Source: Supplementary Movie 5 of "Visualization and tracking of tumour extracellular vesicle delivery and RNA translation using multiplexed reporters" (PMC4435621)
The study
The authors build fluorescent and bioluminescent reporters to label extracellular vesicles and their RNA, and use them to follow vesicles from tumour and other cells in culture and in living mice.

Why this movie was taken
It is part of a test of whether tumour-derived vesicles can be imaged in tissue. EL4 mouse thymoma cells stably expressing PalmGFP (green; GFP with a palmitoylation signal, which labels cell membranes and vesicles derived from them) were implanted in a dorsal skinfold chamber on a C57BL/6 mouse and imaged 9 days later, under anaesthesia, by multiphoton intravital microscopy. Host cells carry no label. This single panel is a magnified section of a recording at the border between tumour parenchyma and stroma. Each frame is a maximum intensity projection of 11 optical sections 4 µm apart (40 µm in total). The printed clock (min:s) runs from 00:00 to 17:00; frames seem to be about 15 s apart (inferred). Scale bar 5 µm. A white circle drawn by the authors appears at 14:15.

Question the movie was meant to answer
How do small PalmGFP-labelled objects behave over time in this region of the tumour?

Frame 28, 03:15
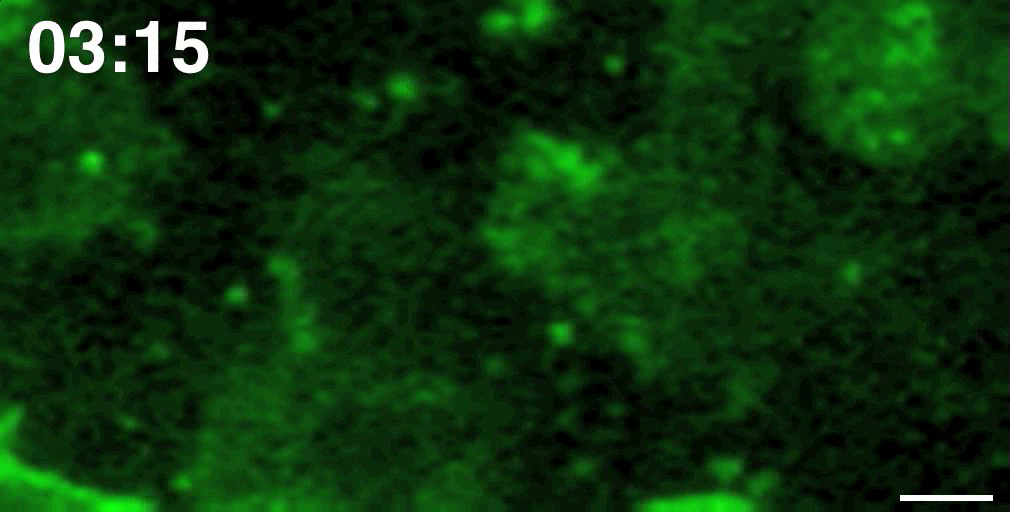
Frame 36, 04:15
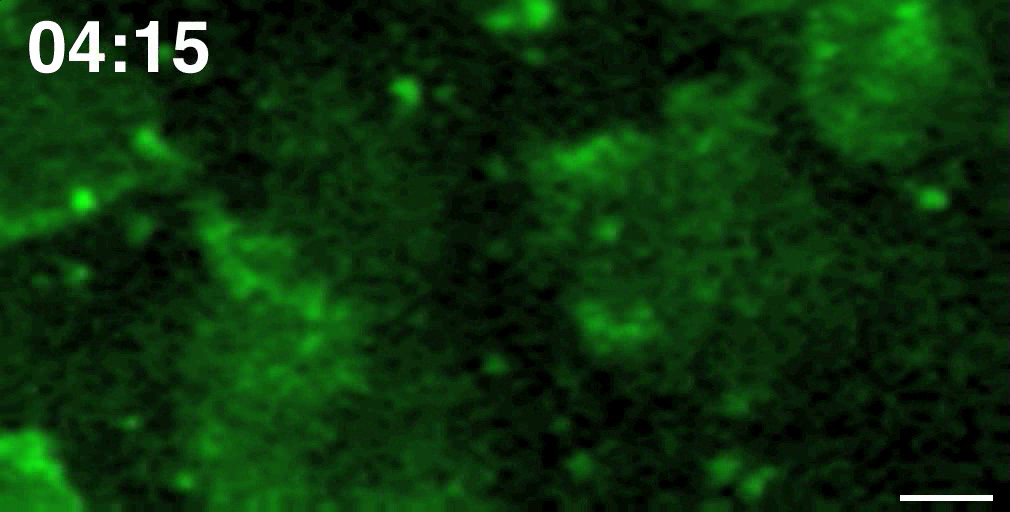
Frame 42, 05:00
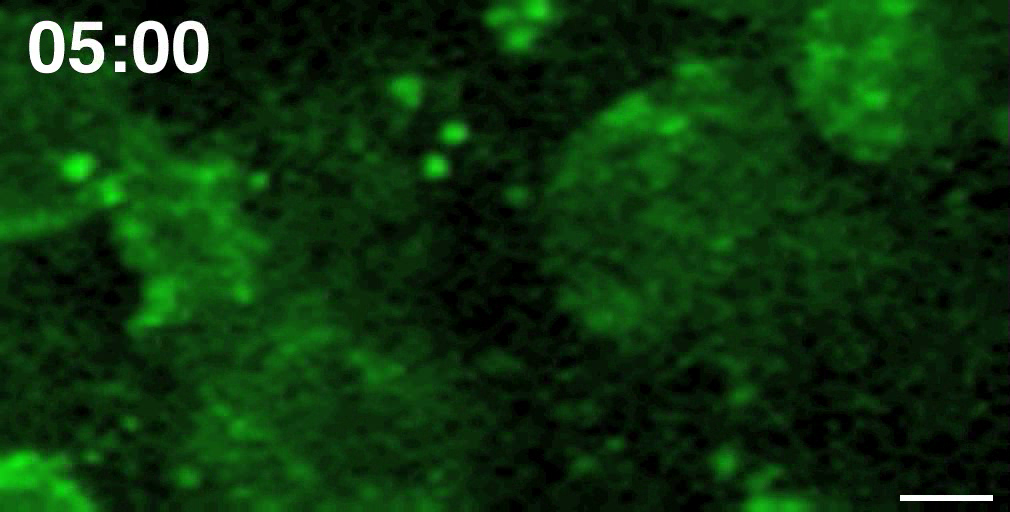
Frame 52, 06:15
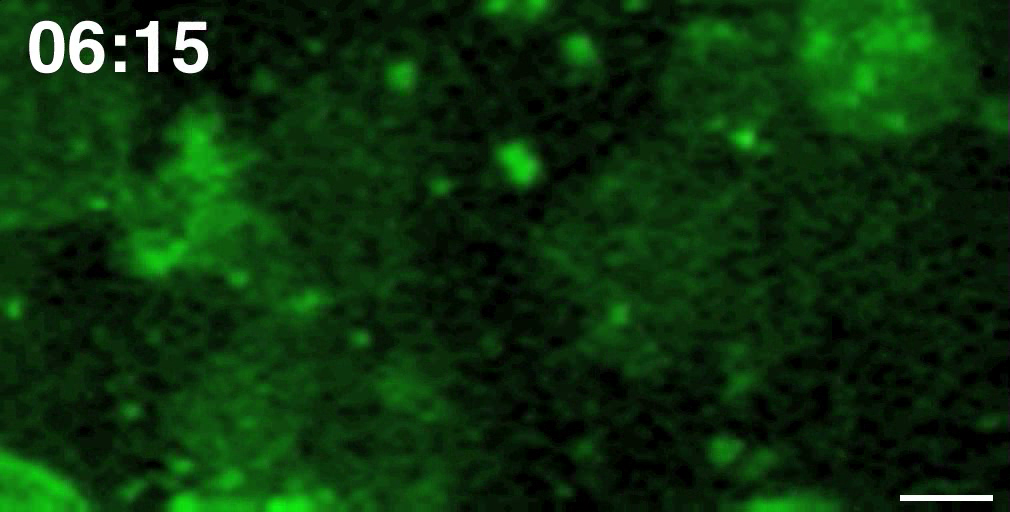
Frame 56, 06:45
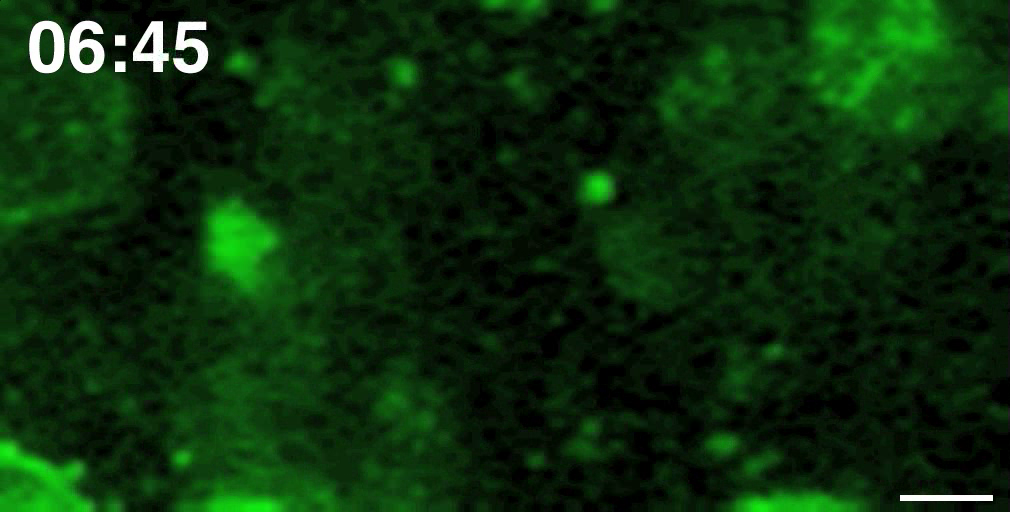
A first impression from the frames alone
A second anchored site is exposed when a tumour cell withdraws. Frames: until about 02:30 the rimmed cell's outline covers this spot. Once it recedes (about 03:15), one or two dim puncta are visible there. A punctum or small cluster can be re-found at that place in most sampled frames to 17:00, sharing the roughly 1.5-2 µm drift of the other anchored sites. The notes describe the same pattern at the very bright cell, so two different cells leave or uncover fixed material as they pull back. Established: migrating cells can leave membrane on retraction fibres, including migrasomes. Inference: the stationary PalmGFP population may be largely footprint material rather than vesicles caught from the fluid. The puncta could instead have been there first, hidden under brighter cells, or lie inside a host cell.

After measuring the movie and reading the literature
Fixed specks uncovered as a tumour cell retreats
When one glowing tumour cell moves away, two fixed bright specks appear where it had been, but the flattened image would have hidden them anyway, and most fixed specks in the recording (10 of 16 in this view) lie outside the places where bright cells were seen earlier.

The deciding tests, depth-resolved stacks and a migrasome or phagocyte label, cannot be run on these files. The first reader saw fixed specks appear where a rimmed tumour cell had been, and suggested that stationary PalmGFP material may largely be cell footprint.

The specks are real at this one site. Two puncta 2 µm apart come into view from about 03:00 as the rim slides past. R1 stays at 9-17 SD in block medians; R2 is weaker and uncertain in single frames. They share the 2 µm tissue drift of puncta that were never covered. R1 fades at about 07:30 together with a never-covered neighbour, which suggests a change of depth. The reader's comparison site, beside the very bright cell, behaves likewise.

What the movie cannot show is arrival. Each frame keeps only the brightest value over 40 µm. Placing the later puncta under the earlier cell changed 0-8% of pixels and left the centre brightness unchanged. An object already above or below the cell would look exactly like one left behind.

Most fixed puncta lie elsewhere. Late in the crop 10 of 16 are outside former bright footprints, and 7 of the 16 were visible from the start at places never masked. Footprints made before recording cannot be seen, so these could be older deposits.

The crop comes from Movie 3, whose larger field allowed the test the reader asked for. The result depends on definition and must be read both ways. With no limit on background, fixed puncta are commoner in former footprints in 12 of 12 settings (for example 29 of 69 against 18.8), though 40 of 69 are still outside; a time-reversed version shows no such effect, with little power. Leaving out ground with hazy cells, 0 of 12 settings are enriched and at most 5 of 32 puncta are inside. I infer that the excess was mainly puncta in dim, persisting cells. That limit was set late, the sample is small, and at least 5 of those settings do not recover this pair. A minority of true footprints therefore remains possible.

The soluble-GFP tumour has 2 fixed spots against 57 at equal contrast, consistent with membrane-derived objects but silent on how they got there.

The paper describes tethered large vesicles and moving clusters; the passages and Fig. 5 do not report fixed puncta in the gap. Deposition of vesicles by migrating cells is already known, including in vivo.

Verdict: observation confirmed at this site; uncovering by a moving cell is the likeliest, ordinary account; 'largely footprint material' is not supported, and the origin of this pair is untested.

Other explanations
Footprint or migrasome-like material left by the retreating cell (about 18%). For: position; parent frame 1 shows the cell with large blebs; unrestricted enrichment in 12 of 12 settings; time-reversed test not enriched in 6 of 6 settings. Against: no linking fibre seen; 10 of 16 late puncta lie outside; no enrichment on dark ground, low power; the reversed test expects only 2-6 puncta.
Vesicles in or on an unlabelled host cell (about 13%). For: the paper proposes host uptake for the moving clusters. Against: nothing direct; untestable here.
Noise, compression or drift artefact (under 3%). Against: about 8-17 SD for R1/R2 in block medians, and the pair found in the parent file, which is the same raw data.
Depth movement versus lateral withdrawal: a 40 µm projection cannot separate them; the parent view shows the cell body shifting down in the image, so lateral motion is at least part.
Arrival from the gap, seen for 1 of 16 puncta: (188,400) gains contrast between about 8 and 11 min. A hazy dim cell edge had been there and the mask covered it in 1 frame, so this single event is weak evidence.

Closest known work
Nearest opened: PMC11473597 (migrasome review): migrasomes deposited along migration tracks in vivo, mouse neutrophil migrasomes seen intravitally. Same idea; there markers and retraction fibres are shown, here neither. Left as new, if true: thymoma cells in a mouse tumour, which these data do not establish.
PMC9091308 (opened): breast tumour cells leave EV-rich trails in culture and 3D/CAM assays; not intravital mouse tracking.
PMC4435621 (source, opened): same recording; tethered and moving EVs described, fixed gap puncta not.
PMC4448148, PMC6068466 (opened, passages only): intravital EV release or exchange; no footprint analysis in the passages read.
PMC7768372 (listing only): palmitoylated EV label; method.

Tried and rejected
First footprint test on the parent: no enrichment (17 of 55 v 14.4). Other mask settings: nominal enrichment in several (3 of 4; 3 of 6 forward at p < 0.05). I then added cluster-preserving and time-reversed nulls, a minimum cell size and a dark-background limit; enrichment persisted in 12 of 12 settings without the limit and was absent in 12 of 12 with it. The limit was chosen after seeing earlier results. The power estimate in a check (0.77 for a 20% extra share) applies to 57 puncta, not to the 32 on dark ground. Noise-relative comparison with Movie 7 was rejected for its lower noise; absolute contrast used. Parent frames 239-240 resemble frame 1 (r = 0.95), a loop or splice, excluded. Single-frame tracking of R2 and (583,463) is unreliable late on. Masks cover only bright cells and only the recorded period.

